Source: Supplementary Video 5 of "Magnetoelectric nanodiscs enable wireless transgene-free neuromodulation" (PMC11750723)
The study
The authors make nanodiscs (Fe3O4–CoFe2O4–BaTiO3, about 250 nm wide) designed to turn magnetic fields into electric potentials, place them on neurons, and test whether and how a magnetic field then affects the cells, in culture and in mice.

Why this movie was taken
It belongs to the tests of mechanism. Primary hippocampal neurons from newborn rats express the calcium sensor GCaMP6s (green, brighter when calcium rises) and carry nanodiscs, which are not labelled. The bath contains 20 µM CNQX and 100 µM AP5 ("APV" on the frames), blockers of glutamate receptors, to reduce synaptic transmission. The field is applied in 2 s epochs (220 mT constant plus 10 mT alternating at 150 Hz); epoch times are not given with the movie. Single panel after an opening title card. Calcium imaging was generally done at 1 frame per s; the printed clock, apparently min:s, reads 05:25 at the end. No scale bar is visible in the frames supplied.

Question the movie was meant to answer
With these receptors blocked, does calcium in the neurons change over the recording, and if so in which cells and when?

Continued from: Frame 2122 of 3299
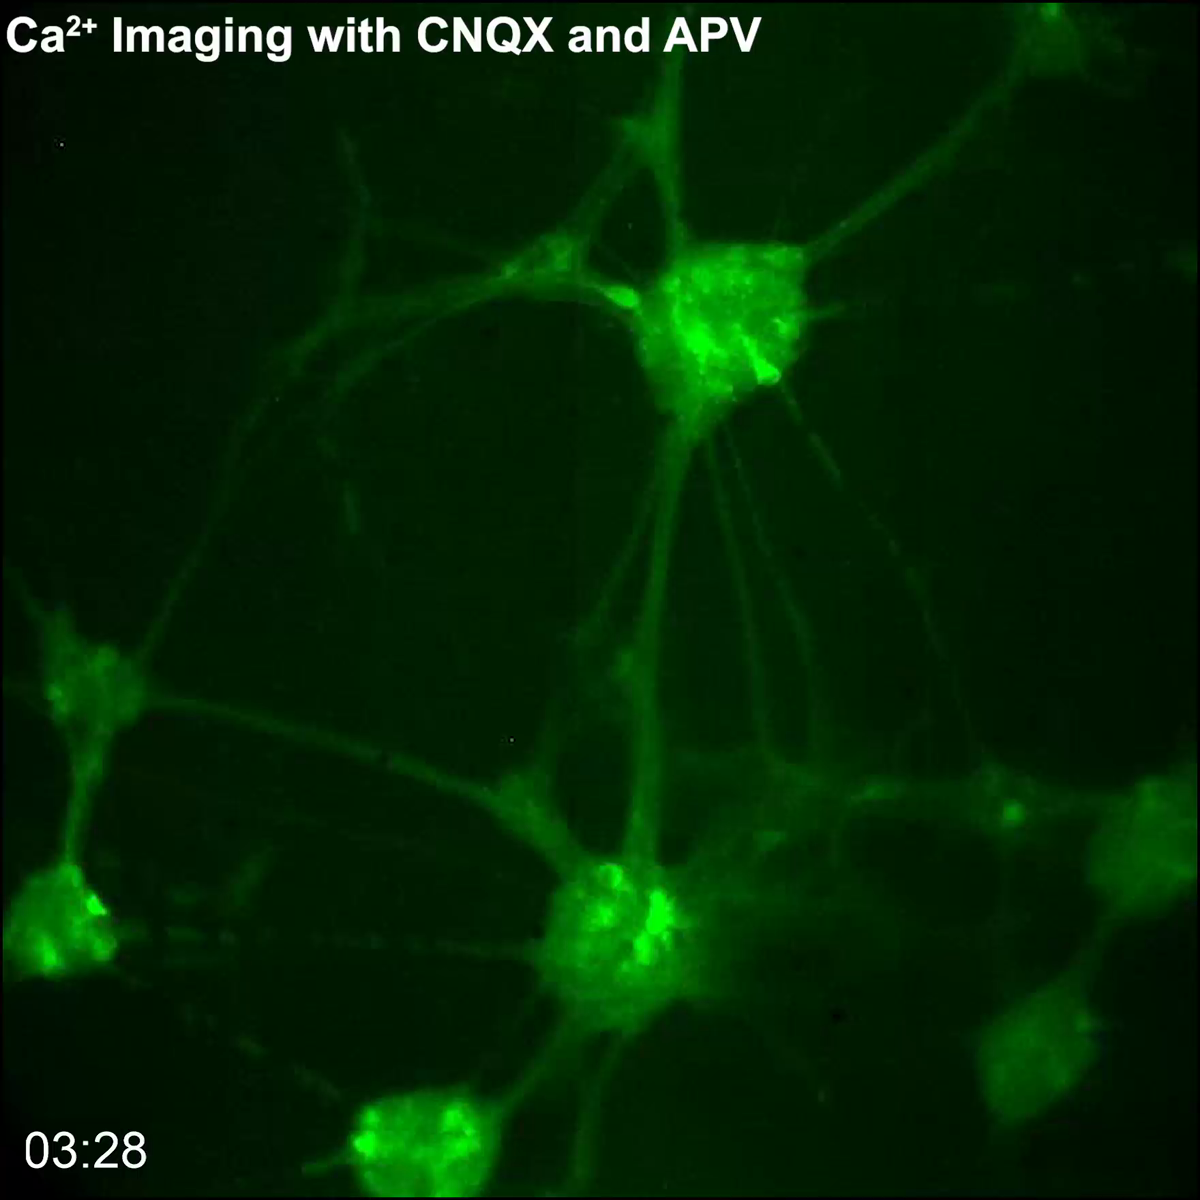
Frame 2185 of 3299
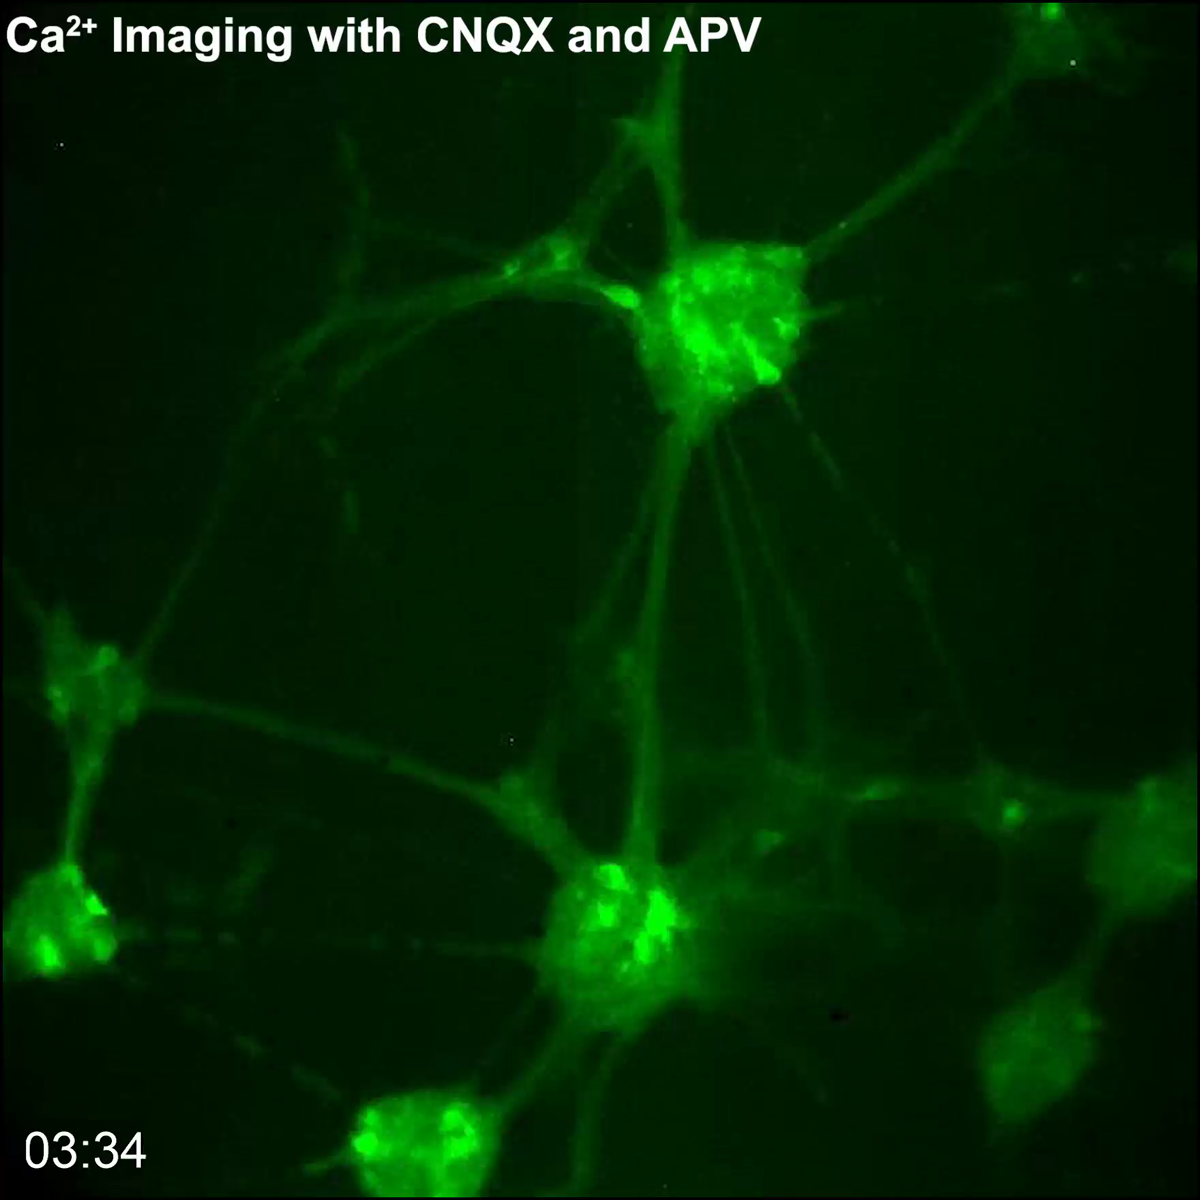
The neurons fire a strong, brief response to a third marked field epoch, after giving none to the second. GCaMP6s is still at baseline when the label appears at 03:28. By 03:29 it has surged in every clump and bundle, far above the 00:28 response. The right-hand clumps look modest because they are dim, but they more than double their resting signal, a relative gain of the same order as in the long bundles, so they are driven too.

Calcium is already falling by 03:31, half of the unsaturated signal is gone about 1 s after the peak, and most bundles and somata are near baseline by about 03:34, so firing probably stopped soon after the field. All regions rise in the same samples, which fits either a shared trigger or fast spread by axons. With AMPA and NMDA receptors blocked, direct depolarization by nanodiscs is plausible, but residual coupling could amplify it, and a mechanical effect of the discs remains possible.

Two responses in three epochs, each starting within about a second of the label, support a link to the field. The failure at 01:58 shows that it depends on the state of the network, and the unlabelled surge at 02:36 shows that the network can also discharge without a marked epoch.

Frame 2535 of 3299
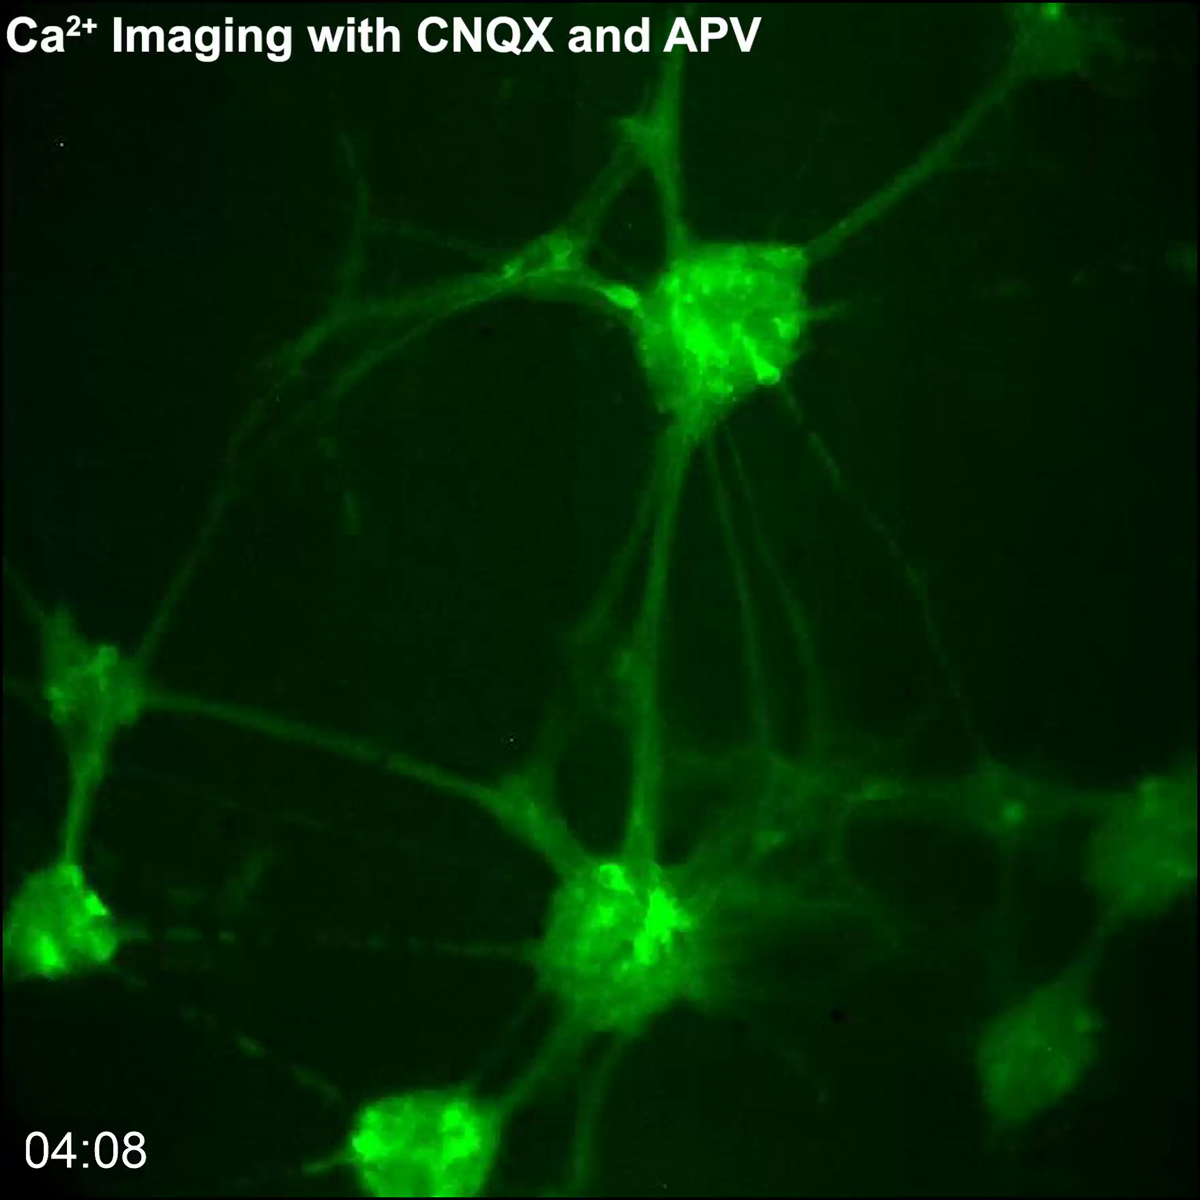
The neurons finish clearing the calcium from the 03:28 response and stay quiet for about half a minute, until a faint rise appears at the end. Leftover signal in the small cell bodies along the bundle toward the right-hand cells, and in a few somata of the left-hand clumps, is gone within seconds, a shorter tail than after the large discharge, as a smaller calcium load would give. From about 03:36 to 04:08 cells hold near baseline, with only a slow climb of 2–3% in the large clumps, so the third epoch left no visible change in network activity over this time.

At 04:08 GCaMP6s steps up by about 30% in the upper of the two left-hand clumps, about 15% in the central and bottom clumps, and about 10% in the upper and right-hand clumps and the bundles. The step is shared by somata and neurites everywhere and resembles the weak rises near 00:28 and 00:34 in its distribution, so it is probably the start of a group discharge rather than refocusing. No field label shows; the field was last on about 40 s earlier.

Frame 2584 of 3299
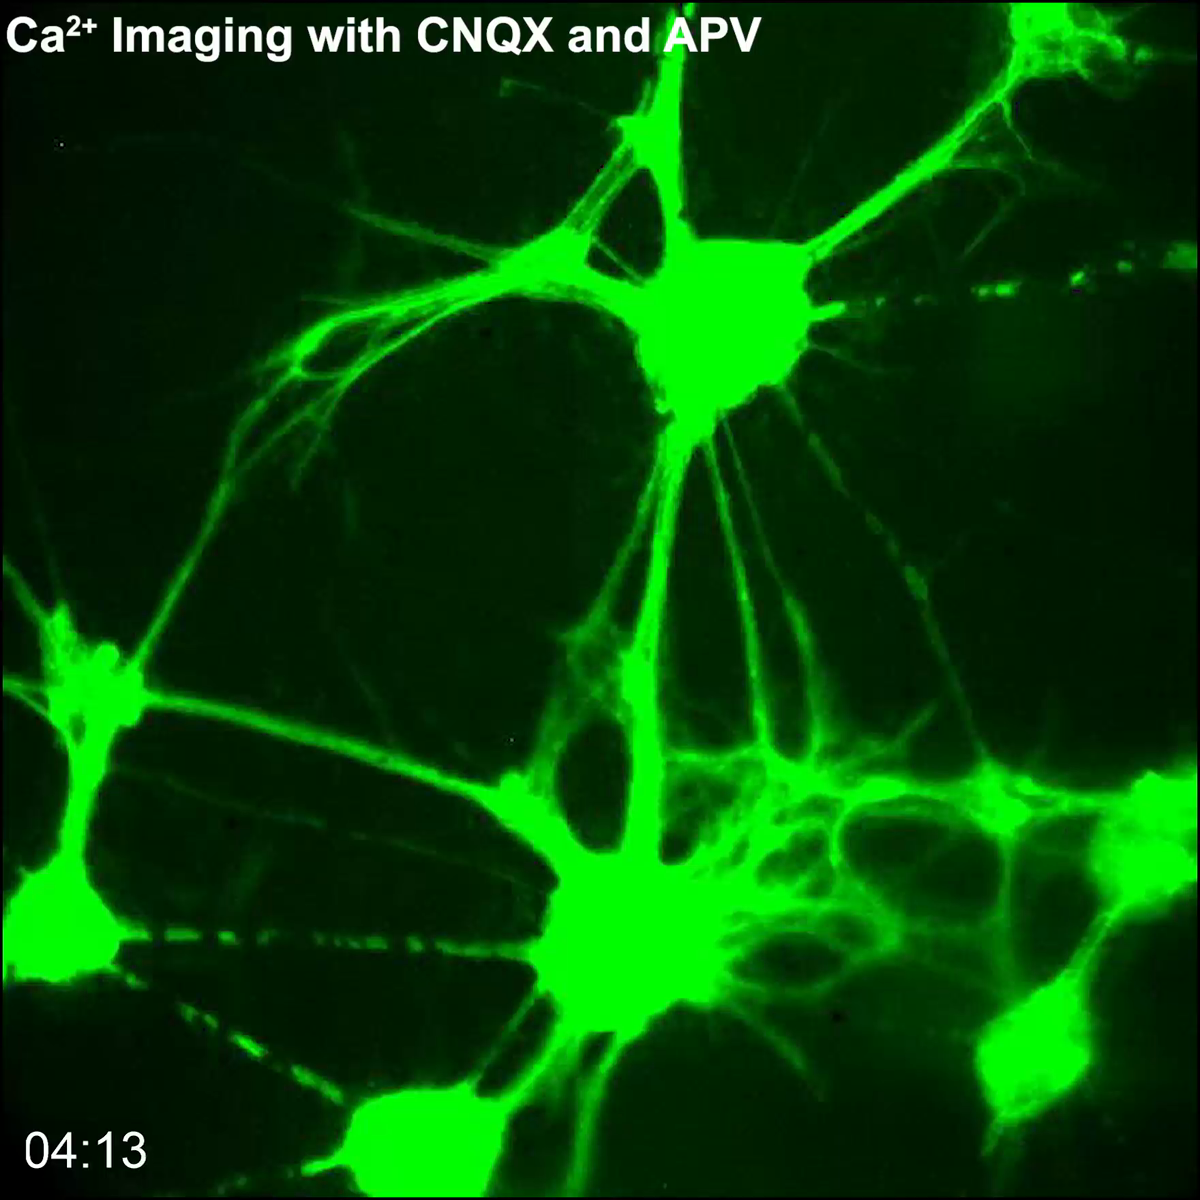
The neurons discharge across the whole network again, much as at 02:36 and with no field label. The faint rise at 04:08 was the foot of this event. By 04:10 GCaMP6s has surged in all clumps and bundles; the dim right-hand clumps reach half their rise less than half a second after the upper and central clumps and about a second after the left-hand bundle, so any delay is at most about one sample. Their later filling on screen, to 04:12–04:13, mostly reflects a weaker signal that takes longer to saturate. In the lower-right clump one cell body stands out early.

Recruitment of separate clumps within about a second fits spread along axons with some coupling that survives the drugs, such as depolarizing GABA or gap junctions. It does not require a slow front of potassium or solution.

This discharge begins about 40 s after the third marked epoch, and the first large one began about 36 s after the second. The similar delays could mean that an epoch shifts excitability for tens of seconds, but no large discharge followed the first epoch at that delay, so chance remains likely enough. Calcium is still high at 04:13, unlike the brief 03:28 response.

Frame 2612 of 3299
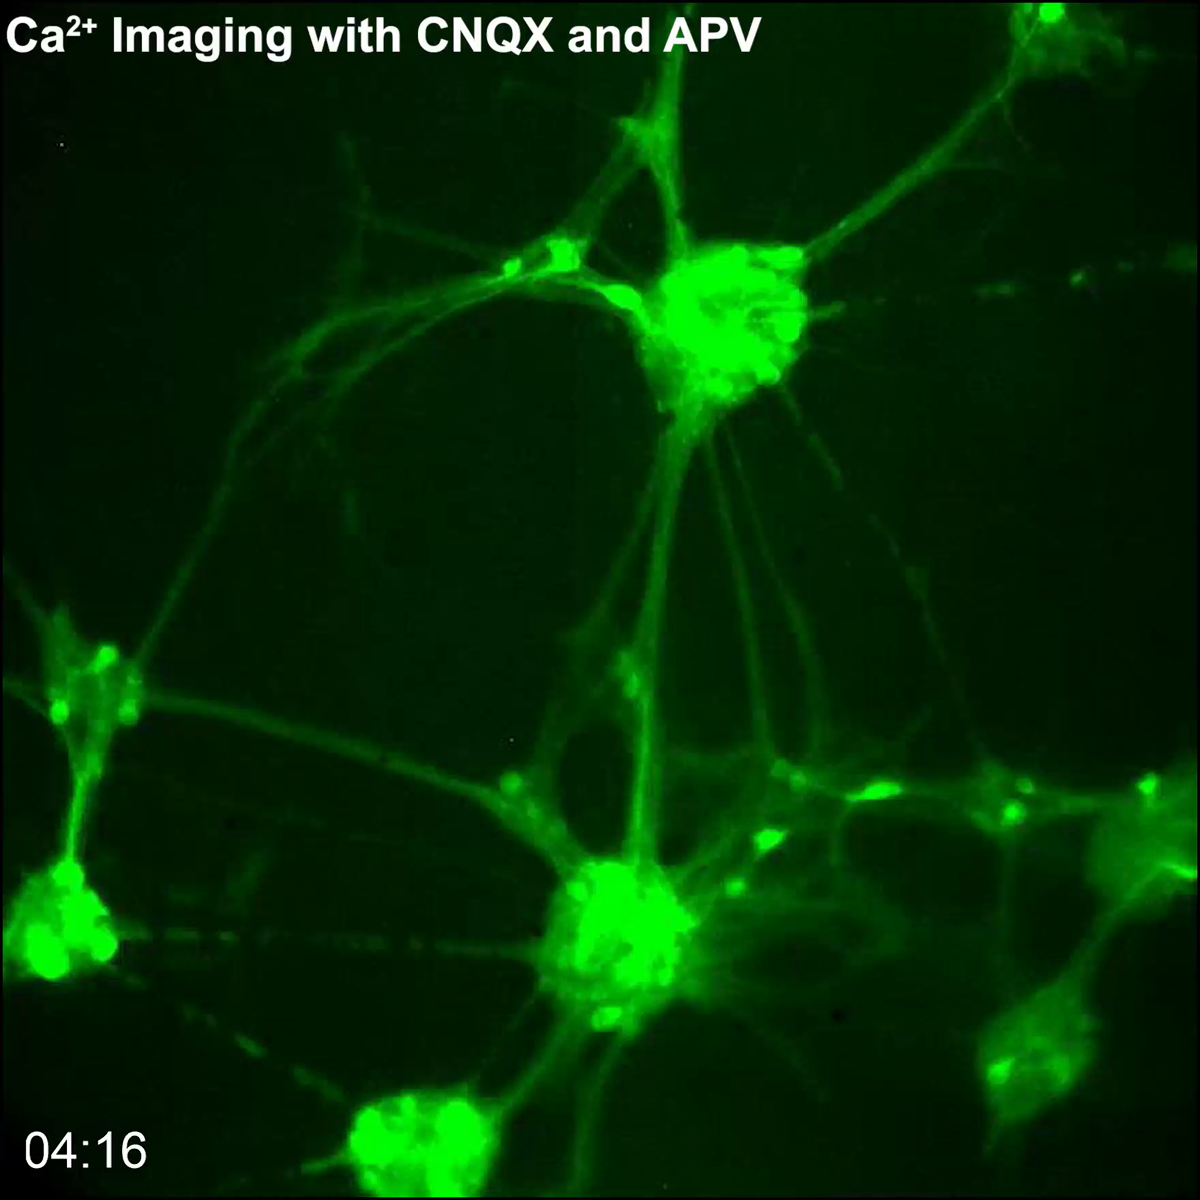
The neurons end this second network-wide discharge and begin clearing its calcium, repeating the synchronized stop of the first. GCaMP6s loses half its unsaturated signal at about 04:14.5 in every region, right-hand clumps included. Somata in the left-hand, central and upper clumps emerge from saturation by 04:16, while the small cells along the bundle toward the right-hand clumps stay bright, and in the lower-right clump a single cell body still stands out.

The discharge held above half its height for about 4 s, shorter than the 6 s or so of the first. Both stop everywhere within about a second. That fits a regenerative network event that limits itself, probably through potassium currents, channel inactivation or transmitter depletion, with the shutdown shared because cells lose one another's drive at the same moment. It also argues against a repeated solution front.

Blocking AMPA and NMDA receptors thus did not fully isolate these cells, so synchrony during a field epoch cannot alone prove direct drive of each neuron. No field label appears.

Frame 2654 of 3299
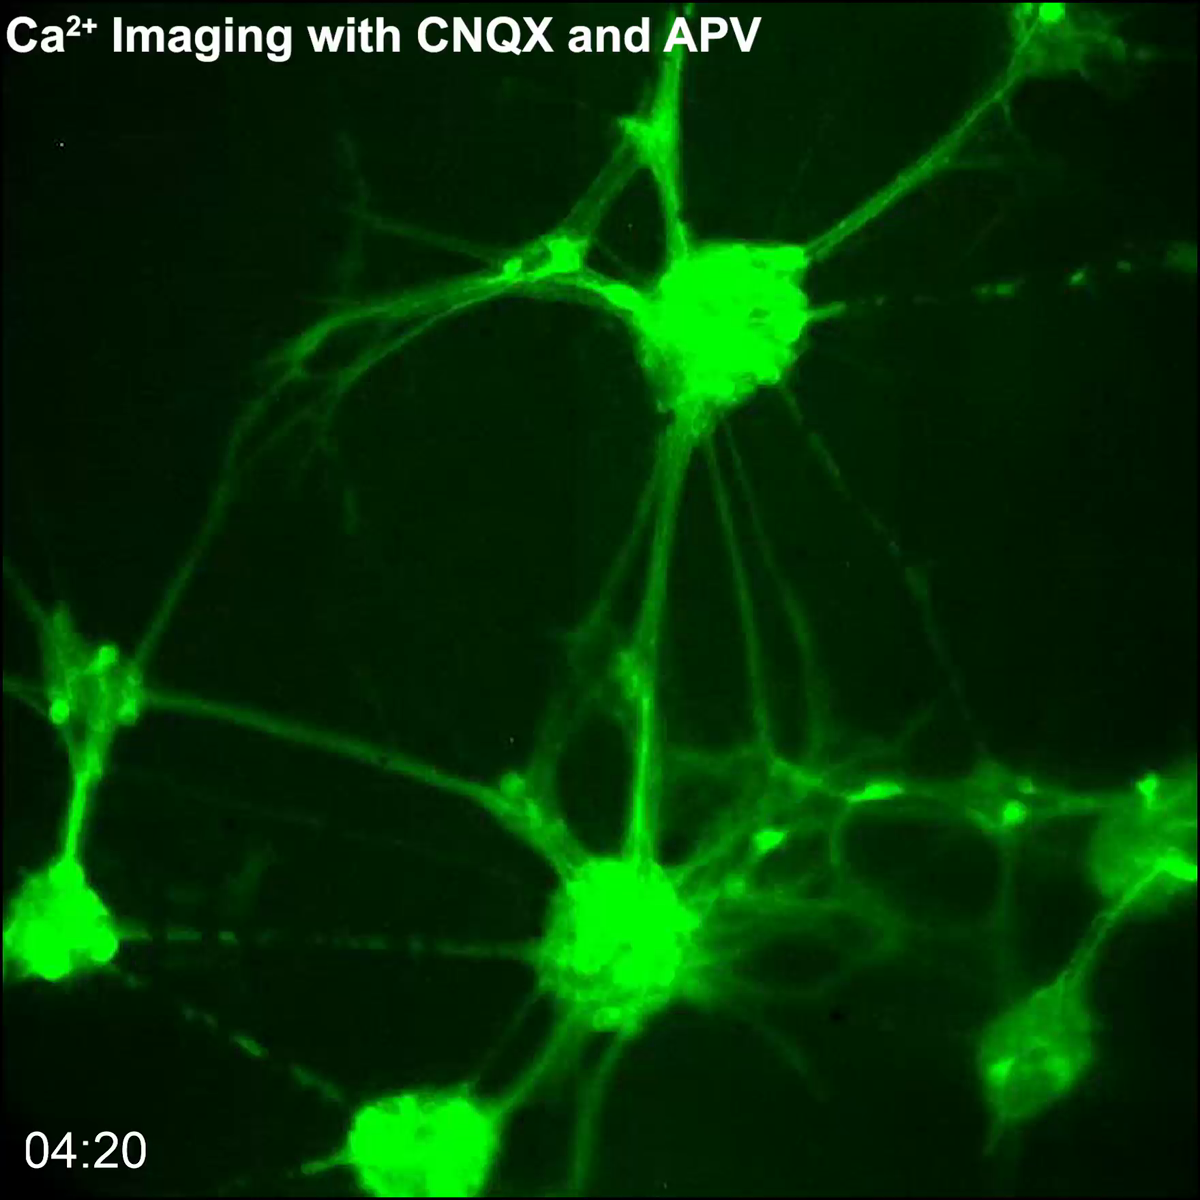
The neurons fire again only about 4 s after the second large discharge ended, before clearing all of its calcium. GCaMP6s falls through 04:18, leaving only some cell bodies bright. At 04:19 it surges in all clumps, their bundles and the beaded processes, rises further in the next sample at 04:20, and is already dropping in the one after. This is a single burst that builds over about a second.

The right-hand clumps join in the same samples as the rest. They gain about three times their resting signal, more than twice as much as at 03:29, so cells there are recruited strongly once the network is already active. Calcium left from the earlier discharge adds to this, and the cells may still be partly depolarized.

Whatever ended the earlier discharge, such as potassium currents or transmitter depletion, wore off within seconds. The first large discharge was followed by quiet, so a rebound of this kind is not an obligatory consequence of a large discharge. No field label appears, and the last marked epoch was about 50 s earlier, so residual coupling or intrinsic rebound firing is the likelier source.

